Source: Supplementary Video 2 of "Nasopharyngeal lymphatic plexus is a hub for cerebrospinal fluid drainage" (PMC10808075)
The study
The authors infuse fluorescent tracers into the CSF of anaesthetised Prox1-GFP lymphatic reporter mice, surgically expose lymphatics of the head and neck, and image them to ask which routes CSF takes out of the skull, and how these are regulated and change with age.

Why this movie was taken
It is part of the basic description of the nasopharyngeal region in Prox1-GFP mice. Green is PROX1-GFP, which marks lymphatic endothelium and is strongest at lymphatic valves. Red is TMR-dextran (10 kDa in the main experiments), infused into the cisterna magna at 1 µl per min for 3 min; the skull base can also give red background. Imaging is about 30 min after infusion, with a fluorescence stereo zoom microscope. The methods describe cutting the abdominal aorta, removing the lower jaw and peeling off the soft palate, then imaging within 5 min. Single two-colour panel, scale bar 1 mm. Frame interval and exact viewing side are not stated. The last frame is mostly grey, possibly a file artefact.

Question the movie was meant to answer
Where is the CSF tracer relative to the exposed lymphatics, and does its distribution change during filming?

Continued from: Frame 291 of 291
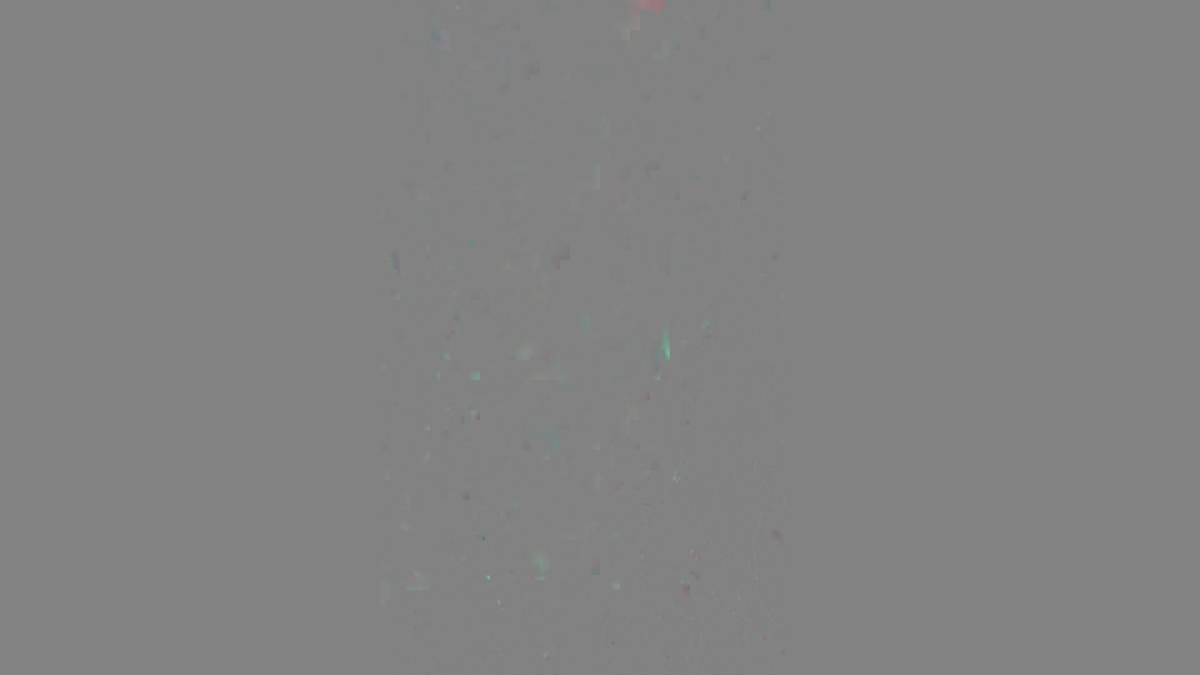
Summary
Lymphatics lining the mouse nasopharynx are a likely outlet for CSF. In other work they pass CSF through medial cervical vessels to the deep cervical nodes, and have short lymphangions, unusual valves and no smooth-muscle coat (PMC13669845). Frames here probably follow depth, not time: focus steps once through the bed without drift or return. At frame 1, about 30 minutes after infusion, dextran already occupied the lateral margins and parts of several central PROX1-GFP vessels. By frame 78, focus had resolved a broad oblique lymphatic crossing the midline region, narrower tracer-bearing vessels on each side, and V-shaped, probable valves pointing toward the converging trunks. By frame 119 the trunks were sharp but weakly filled. By frame 194 narrow vessels were sharp along both flanks, and by frame 270 an outer looped mesh; neither held obvious dextran. Vessels that appeared had come into focus, rather than grown or filled. Frame 291 is a decoding fault and carries no biology.

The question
The movie answers where, but not whether the pattern changes. Dextran lies at the lateral margins and in central vessels leading from them, most clearly in a straight, narrow vessel beside the oblique one and in a vessel entering the opposite trunk (frame 78). It weakens in the trunks even when they are sharp and nearly vanishes at the convergence (frames 119 and 157). It does not follow the focused flank plexus (frames 194 and 270). Patches blur in place as focus moves, which is not clearance. Because each layer is sharp only once and the frames step through depth, absence of a front, pumping or clearance says nothing firm about flow, and smooth-muscle pumping is not expected here. Direction is hinted at only by valve shape. Rate and the cause of the weak trunk signal remain unanswered; an untreated background control is lacking.

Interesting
First, central vessels carry dextran while the neighbouring flank mesh shows none in focus (frames 194 and 270). Calibre is not the reason, since a narrow central vessel was densely filled and a wider flank vessel was not. Another recording from the study shows tracer similarly confined to central vessels. CSF and local pharyngeal drainage may use partly separate vessels that meet later. Confidence is moderate, since filling below roughly a third of that in a central feeding vessel could be missed. Injecting a second tracer into the pharyngeal wall, with an uninfused control, would test this.

Second, valves may set where tracer accumulates. The straight vessel's dextran column, about 0.6 mm long, falls by roughly half at a compact PROX1-GFP spot (frame 78), and the opposite-side trunk is tinted before a paired bright spot but much weaker beyond it (frame 157). Both could be valves holding or metering lymph, or places where the vessel changes depth. Confidence is low. Fixed-focus imaging of tracer crossing one such spot, then staining for valve leaflets, would test this. The oblique lymphatic might also balance drainage between sides, but its target trunk has a tracer-bearing vessel from its own side, so crossing is unproven.

Third, two compact tracer-channel patches beside the trunks, each about 0.1 mm across, stay fixed and lack an obvious matching PROX1-GFP outline (frames 78, 119 and 157). They could be dextran trapped in a vessel, leaked tracer, a cluster of macrophages that took it up, or autofluorescence. Confidence is low. Sections stained for LYVE1 and CD206, compared with uninfused mice, would distinguish these.

